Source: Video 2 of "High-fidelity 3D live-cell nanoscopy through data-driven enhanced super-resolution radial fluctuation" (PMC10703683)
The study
The authors develop eSRRF, software that computes one image from a series of camera frames using small frame-to-frame fluorescence fluctuations, and test it on several microscopes and samples.

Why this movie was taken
It applies eSRRF to lattice light-sheet (LLS) volumes. Human Jurkat T cells carry BODIPY ER-Tracker, a dye for the endoplasmic reticulum (ER); no genetic change or drug treatment is described. The colour scale runs from black through orange to white and shows signal intensity. At each plane 100 frames of 10 ms were taken and processed plane by plane; the stage step was 276 nm. The imaged volume was 79 × 55 × 35 µm, about 2 min per volume (7.6 mHz). The film opens with a title card; later frames labelled "LLS + eSRRF" are processed data. Scale bar 3 µm. No clock is visible in the frames checked. Unsure: whether successive frames are depths, viewing angles or times, and whether unprocessed data also appear. The caption says live cells, but the methods describe fixation.

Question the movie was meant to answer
How does the ER label appear through the cell volume in LLS data processed with eSRRF?

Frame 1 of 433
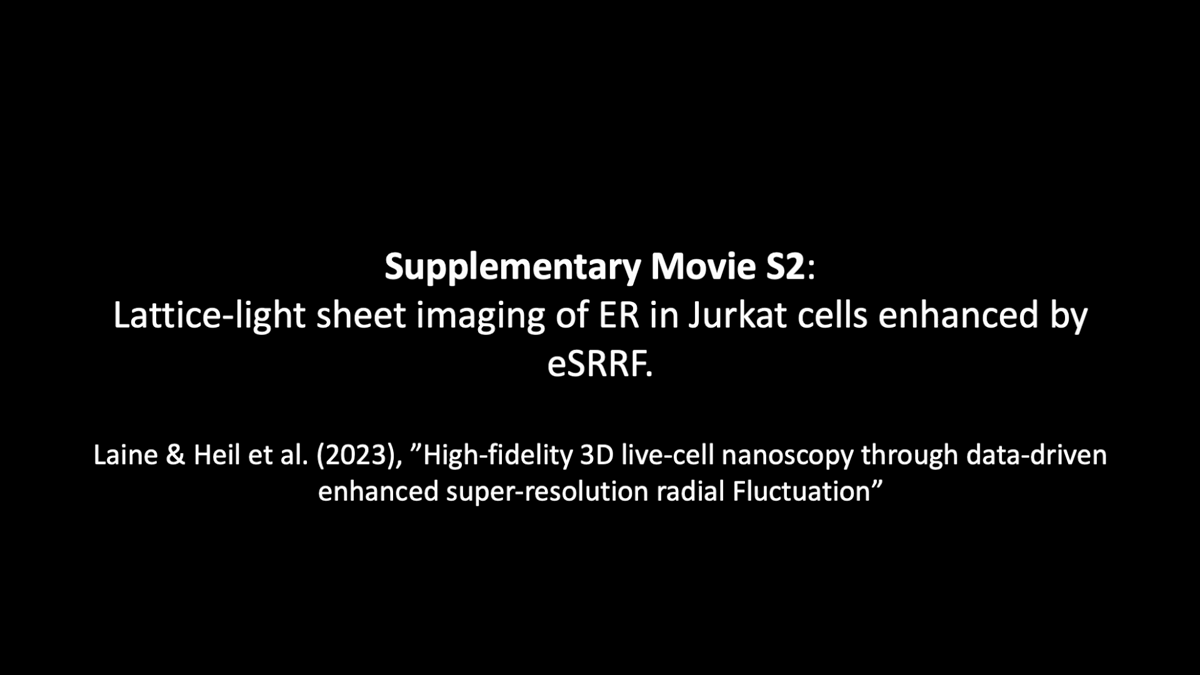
The system is the endoplasmic reticulum of Jurkat cells, a human leukaemic T-cell line. In T cells generally, a large nucleus leaves only a thin shell of cytoplasm, so the ER is packed into a narrow space. It is one continuous membrane, running from the nuclear envelope into sheets and tubules that reach the cell periphery. There it folds and exports proteins, makes lipids and stores calcium; in other work, T-cell receptor signalling empties that store and STIM proteins in the ER open Orai channels at the plasma membrane.

BODIPY ER-Tracker dyes generally carry glibenclamide, which binds sulphonylurea receptors of ATP-sensitive potassium channels on ER membrane. The signal should therefore report where dye-bearing membrane lies, not calcium or ER activity. No stimulus is described, so the experiment probes how the ER is arranged through the cell's depth. At about two minutes per volume, living tubules, which typically remodel within seconds, would move between planes; if the cells were fixed, changes between frames would reflect depth or viewpoint.

No cell is visible yet: the title card names only ER in Jurkat cells, so the state of their ER cannot be judged from this frame.

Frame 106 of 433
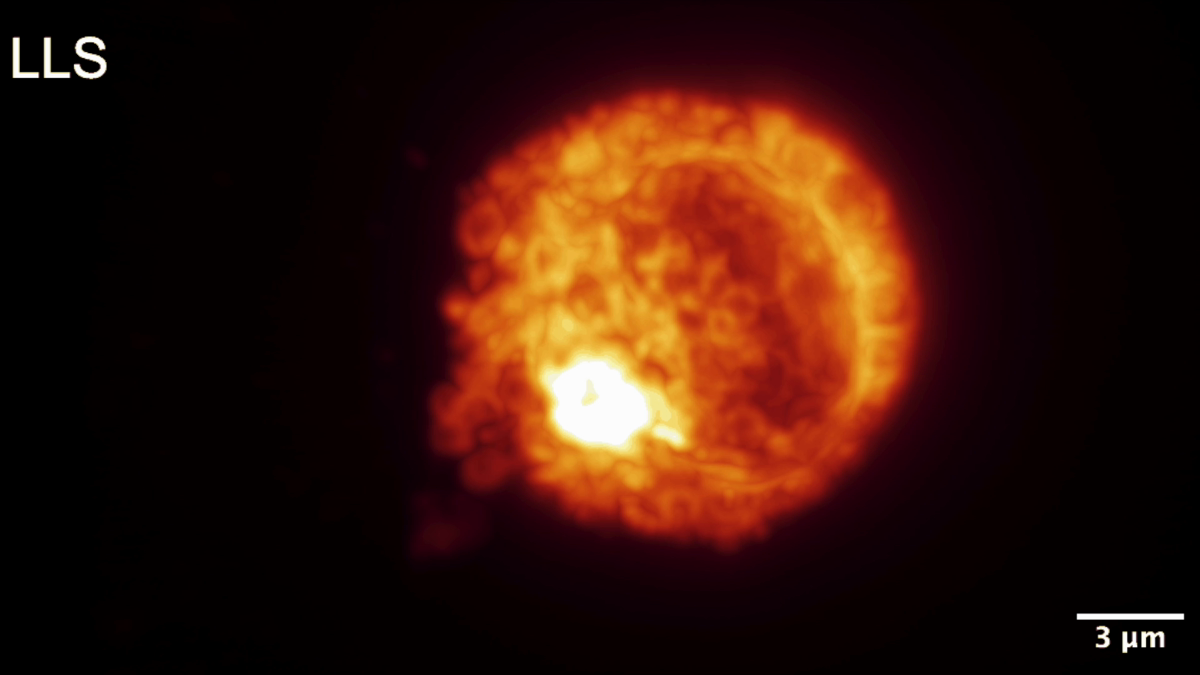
This Jurkat cell packs its ER around a large nucleus, as a T cell's thin cytoplasm requires. On one side ER-Tracker signal forms a rim about 1.5 µm thick outside a narrow line that fits the nuclear envelope, whose outer membrane is continuous with the ER. Inside that line the probable nucleus is dim. On the opposite side, toward the lobed edge, dye-rich material spreads over some 5 µm, but this need not be a wide block of cytoplasm: ER lying over or under the nucleus would veil it in the same way, so the nucleus's margin there cannot be placed. Patches and small rings inside the visible border could be envelope folds or cytoplasm above or below it.

In the veiled region, the dye surrounds dim pockets, probably mitochondria or vesicles occupying gaps in the ER. The brightest mass, about 2.5-3 µm across, may be ER crowded around the centrosome and Golgi, or dye collected in lysosomes or lipid droplets; saturation hides its structure. Rounded lobes on that side could be blebs, which may indicate stress or fixation. The "LLS" label suggests this is unprocessed data, and one view cannot show movement.

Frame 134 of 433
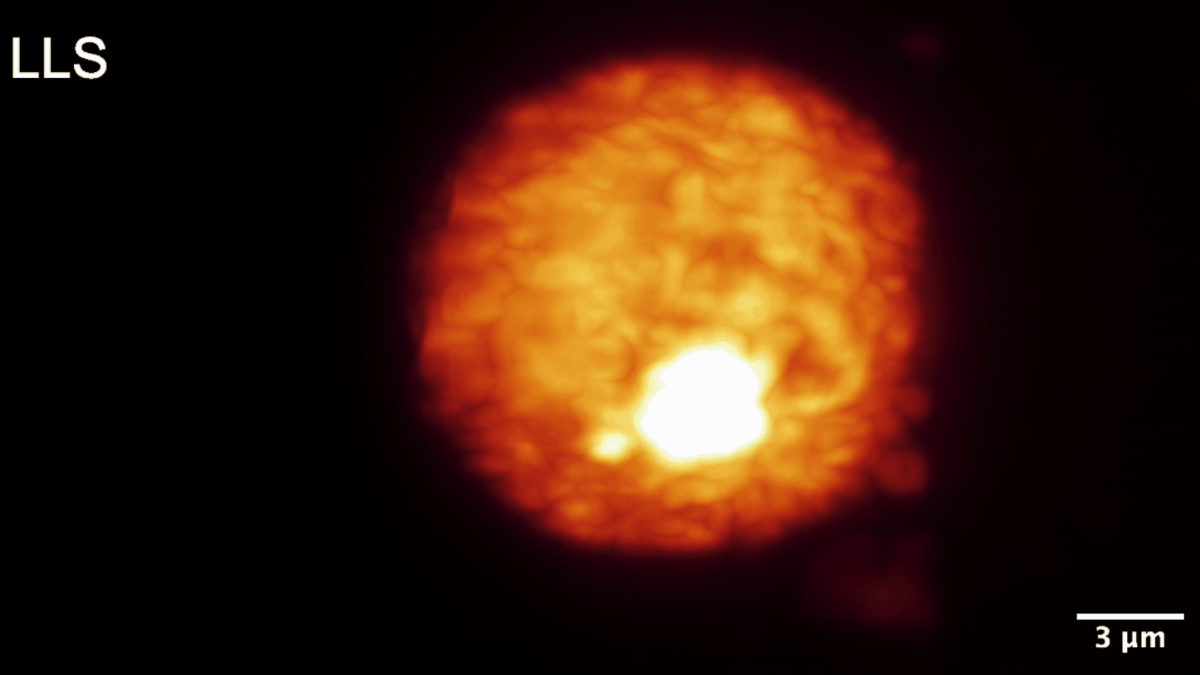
The ER has not visibly remodelled here: the viewpoint swings around one nearly unchanged cell. The bright mass beside the nucleus drifts outward by about 1 µm, then crosses some 4 µm toward the opposite side, while the faint material outside the cell sweeps much further, as rigid rotation predicts. Pieces below and above the cell also spread apart as they cross, by more than half their first separation, which fits perspective on objects swinging through the near side. An ER rearrangement would not carry that outside material along with it.

From this side, cytoplasmic ER-Tracker signal covers the nuclear region, so the dim nucleus and its envelope line disappear without the nucleus being lost. This fits a dye-bearing shell around the nucleus. The mass looks larger, growing from about 2.5 to 3.4 µm, probably because it nears the viewer and is seen from another side. It stays compact, so it is a chunky body rather than a flat sheet, though this cannot separate perinuclear ER from dye-filled lysosomes or lipid droplets.

The briefly straight cell edge is probably a crop rather than an adhesion contact, and the edge-on streaks may reflect poorer axial resolution rather than aligned ER sheets.

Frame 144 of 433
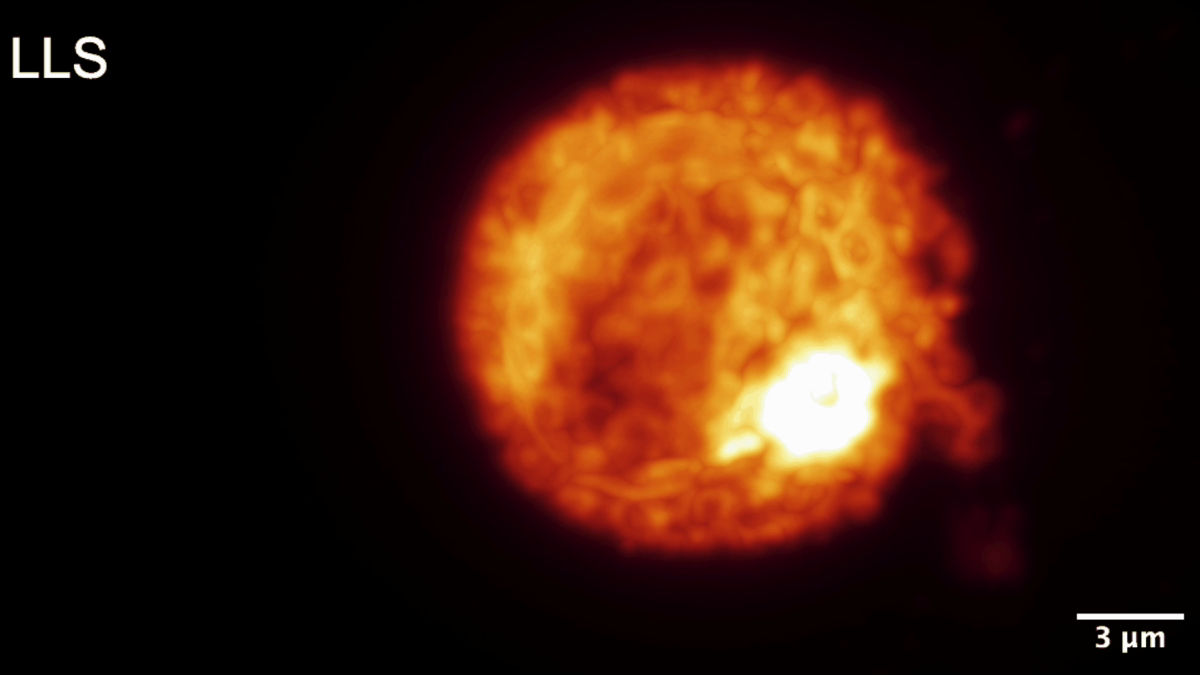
The cell's ER again appears to be viewed from a new side rather than reorganised. The bright mass moves about 3 µm, and the material outside the cell and the surface lobes swing the same way. The mass slows toward the end, as expected for a structure nearing its widest projected position on a rotating body, and the outside pieces draw back together as they leave the near side.

This angle reopens the view into the nucleus, a dim oval some 5 by 8 µm where least cytoplasm overlies it, supporting the idea that dye-bearing cytoplasm had hidden it. ER-rich signal lies mainly between that oval and the lobed edge, where rings about 1 µm across probably mark ER, or the dye itself, around mitochondria or vesicles. Fine lines beneath the nucleus could be its envelope or ER sheets seen edge-on.

The lobes come into profile without clear sign of growth, so they need not be active blebbing. A small, slightly dimmer patch inside the bright mass hints at internal structure, such as membrane around a centrosome or clustered vesicles, but near-saturation makes that a guess.

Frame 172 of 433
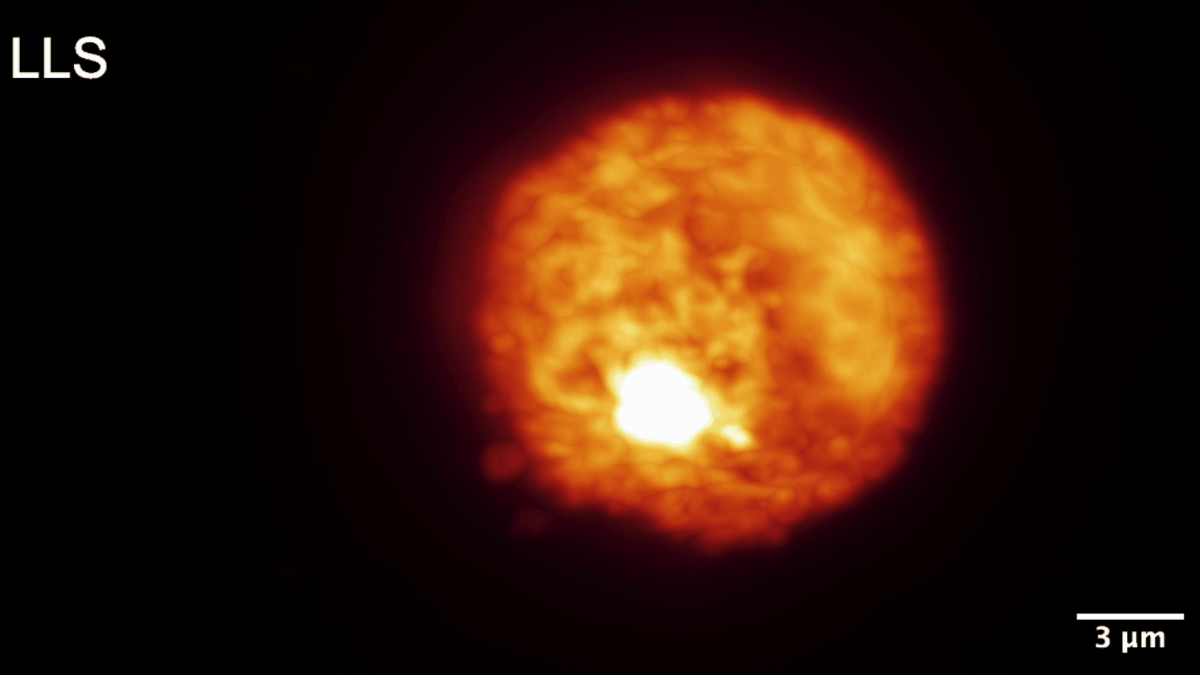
The cell's ER still shows no sign of remodelling; the view continues around it to nearly the opposite side. The bright mass reaches its outermost position and then crosses back by about 5 µm, while the nucleus, dye-rich rim and outside material end up roughly mirror-reversed. The outside pieces pass out of sight behind the cell on the way, as the far half of a turn would require.

A small bright satellite passes from one side of the mass to the other. It reaches its own outermost position later, so for a while it lies farther out than the mass before following it back. It is thus a neighbouring or attached body at a different depth, perhaps a lysosome, a lipid droplet or an extension of dense perinuclear ER. The main mass now measures about 2.5-3 µm across, supporting a compact body.

The nucleus opens as a dim oval, becomes covered by dye-bearing cytoplasm, then partly reappears opposite the mass, supporting a nucleus wrapped in an ER shell whose projected thickness varies with the view. The coarse streaks in between are probably axial blur, so they do not show sheet-like ER.

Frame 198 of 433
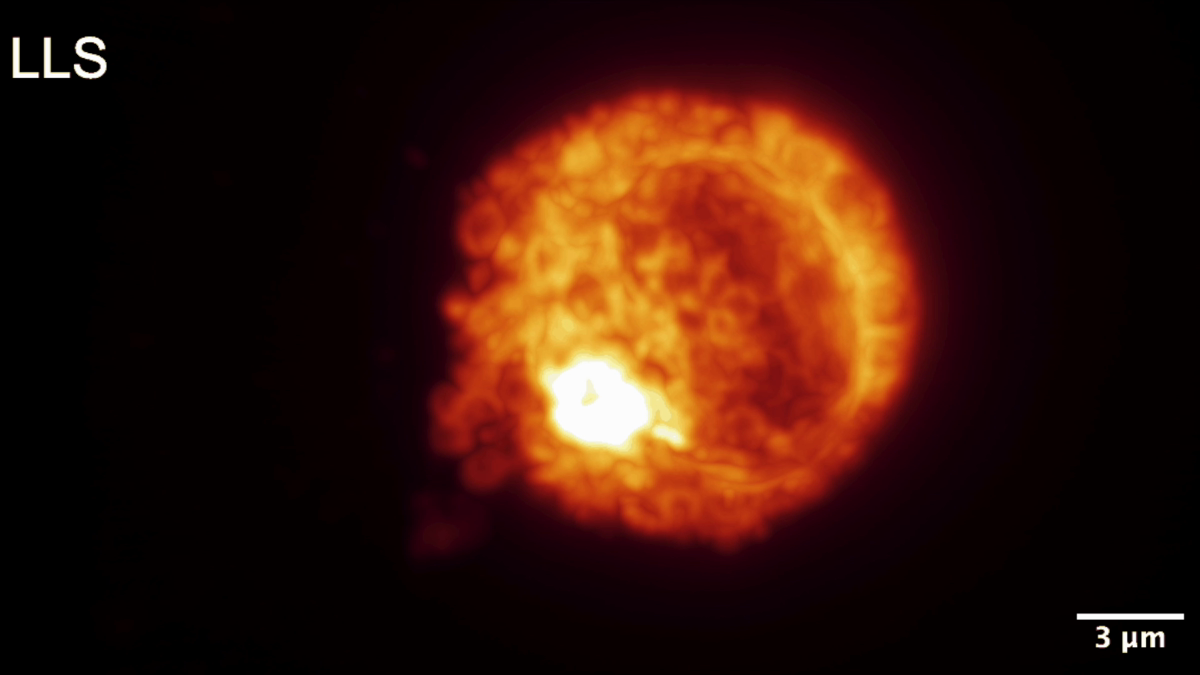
The cell's ER comes through a complete turn unchanged: the viewpoint swings off the covered face and back onto the open nucleus, and the final view matches the first LLS view down to fine detail. The mass, lobes and outside material shift together, quickly at first, overshoot slightly, then drift back about 0.3 µm and settle. Living ER that had remodelled between volumes would not return so exactly, so all these angles probably show one recorded volume.

The nucleus is again a dim oval, with a thin continuous line along its far border that is probably envelope; toward the lobes its margin stays veiled. Outside the line, the rim narrows to about 1.5 µm and is crossed by short alternating bands, perhaps ER squeezed between mitochondria or vesicles. A ring about 1 µm across over the nucleus could be ER around an organelle above or below it, or an envelope fold.

Several surface lobes have brighter edges than cores, suggesting dye in a bounding membrane rather than ER filling them. The dim spot inside the bright mass persists here, making real internal structure likelier, though near-saturation still hides its identity.

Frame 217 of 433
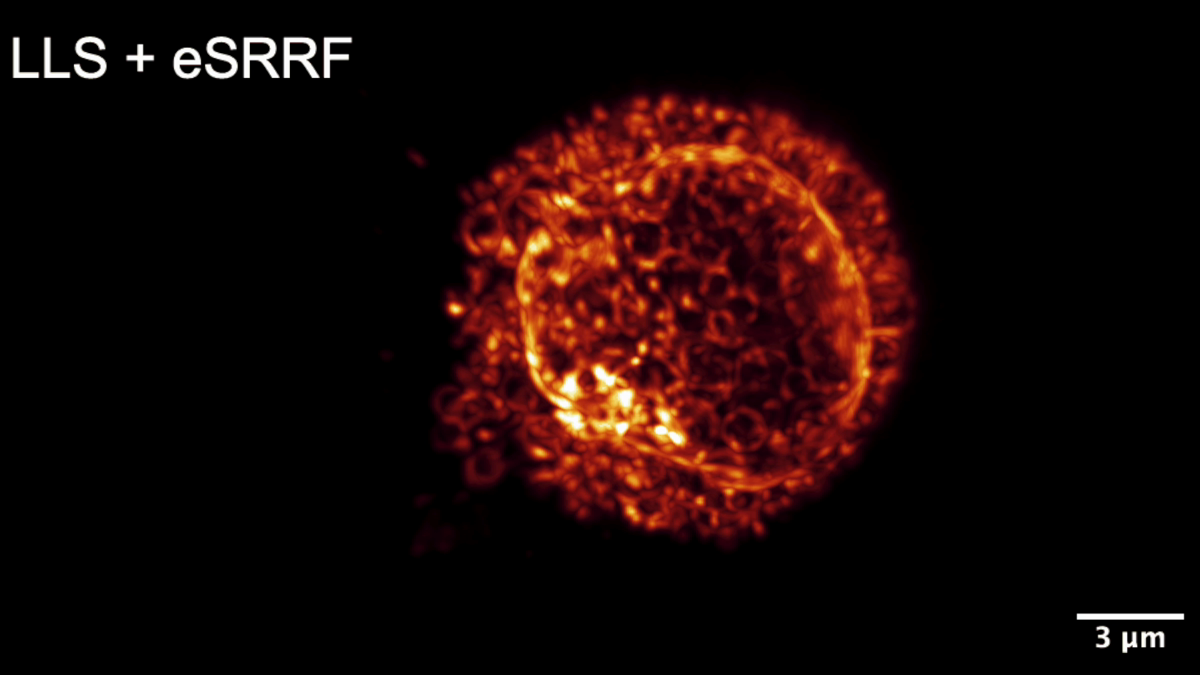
The cell's ER did not change here: the view stays still, then the same view returns as eSRRF-processed data, so the new detail is resolution, not remodelling. The nuclear envelope now traces a nearly closed outline about 9.5-10 µm across, including the side toward the lobes, and sits almost centrally in a cell body about 12.5 µm wide. The dye-rich material that veiled the lobed side therefore lies over or under the nucleus, within a shell only about 1-2 µm thick at its sides. Parallel strands along the envelope may be folds or adjacent ER sheets; its two membranes are too close to separate.

The bright mass resolves into clustered puncta at the nuclear outline's edge, perhaps in an indentation. That favours vesicles, lysosomes or lipid droplets over one solid ER sheet, though eSRRF can fragment dense signal. Lobes and perinuclear bodies appear as hollow rings about 1 µm across. Some match rings in the LLS view, so the larger ones are likely real. They may be membrane around dye-poor mitochondria or vesicles; rings inside the cell could also be open meshes of the ER network, since live COS-7 ER in another movie of this study has meshes of similar width.

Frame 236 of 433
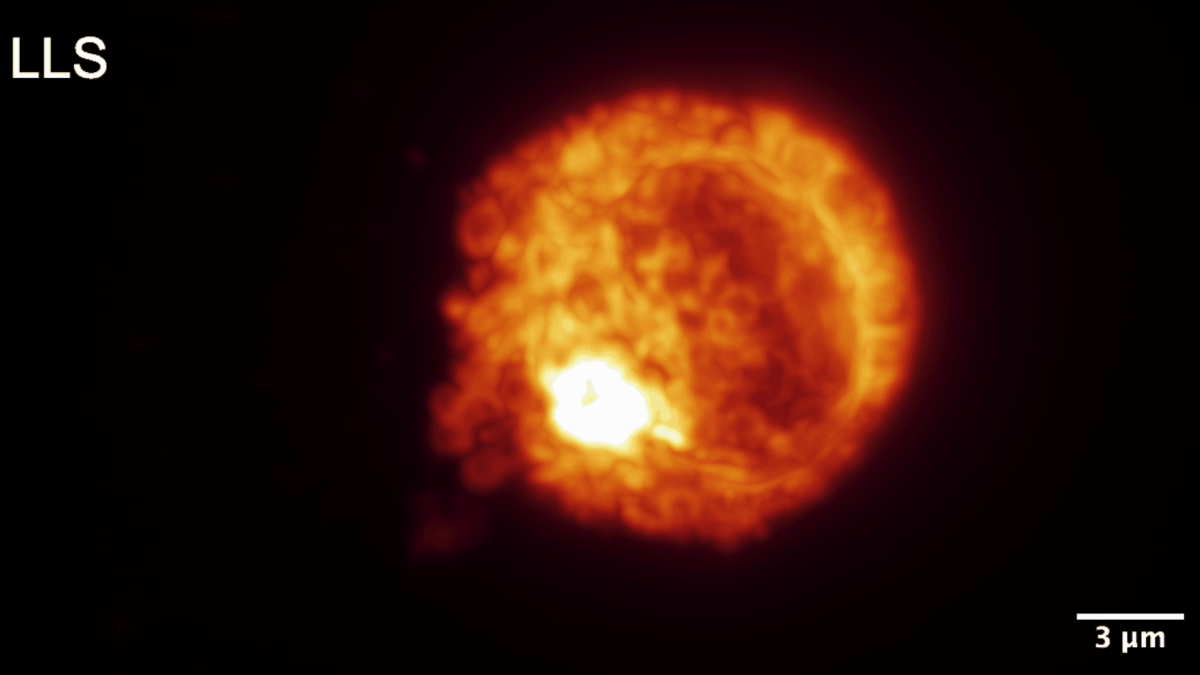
The ER did not visibly reorganise: the same view of this Jurkat cell is held, then returns to the LLS version, so the lost detail is resolution rather than membrane breakdown.

The comparison tests last note's structures. The dim spot in the bright mass coincides with a gap between the eSRRF puncta, and the small satellite keeps its place, supporting a real cluster of bodies, probably vesicles, lysosomes or lipid droplets. A strand about 1 µm long running outward from the nuclear envelope appears in both versions. It may be an ER tubule, or a sheet seen edge-on, joining the outer nuclear membrane to the peripheral ER, though continuity is not resolved.

The envelope toward the lobes remains less certain, because cytoplasmic dye signal veils it in LLS. The peripheral cytoplasm also looks more continuous here, so the separate eSRRF spots need not mean fragmented ER.

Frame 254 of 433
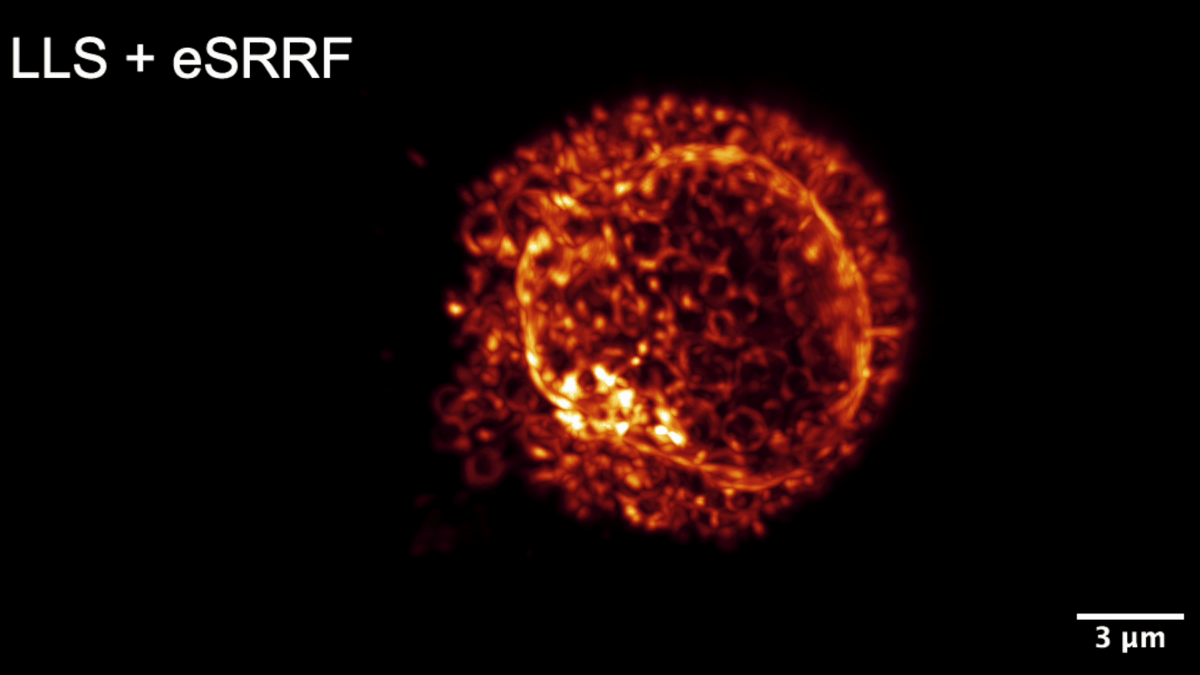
The ER again shows no visible rearrangement: the cell is held in the same view and eSRRF detail returns, so the switch carries no membrane movement.

The nuclear envelope appears to pass along the outer side of the bright puncta instead of bending inward around them. That weakens my earlier suggestion of an indentation at the nuclear edge; the cluster more likely lies over or under the nucleus, or in a hollow facing the viewer. Resting lymphocytes generally tether the centrosome to the nucleus (PMC4802043), and Golgi and endosomal compartments move with it (PMC8873515), so a lysosomal or vesicular cluster is plausible, but no marker here identifies one.

Many rings about 1 µm across lie within the nuclear outline, and one near its centre matches a ring in LLS. They are probably membrane around organelles, or ER meshes, in cytoplasm over or under the nucleus rather than ER inside it. The envelope's gap toward the lobes could be crowded signal, not a break.

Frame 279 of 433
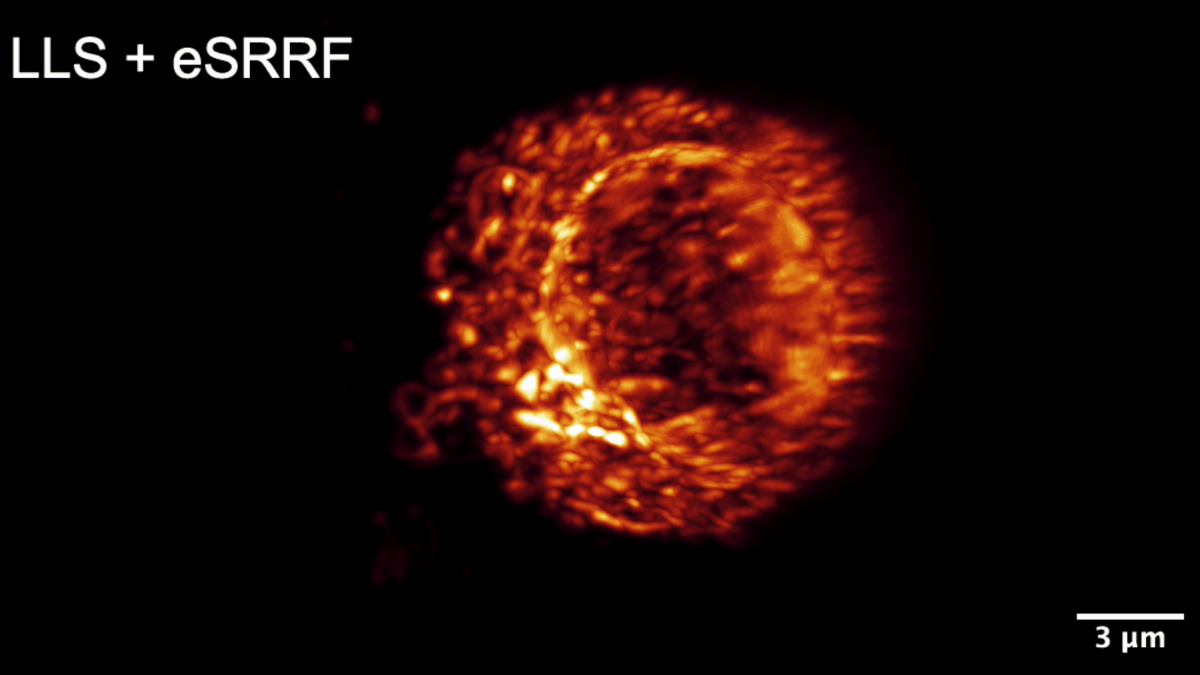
The ER shows no sign of remodelling: after the hold, the view rocks slightly one way, shifting material outside the cell by about 0.4 µm, then reverses and turns around the cell in the other direction, slowly at first and then faster. Cell and outside material move together throughout.

The turn adds depth information. The bright puncta move toward the lobes while the envelope on that side moves inward, so the cluster now projects mostly outside the nuclear outline. That supports a cluster in cytoplasm over or under the nucleus, where T cells generally gather lysosomes and Golgi, though this dye cannot identify it.

The nuclear outline narrows to about 8 µm, and the far envelope broadens from a line into a patchy band. Probably its curved surface, with nearby ER, is now seen obliquely.

Rings across the nucleus become parallel streaks, as do structures in the far rim. This probably reflects poorer axial resolution, so it does not mean that organelles collapsed or ER tubules aligned. The short strand beyond the envelope now resembles its neighbours, weakening its reading as an ER connection.

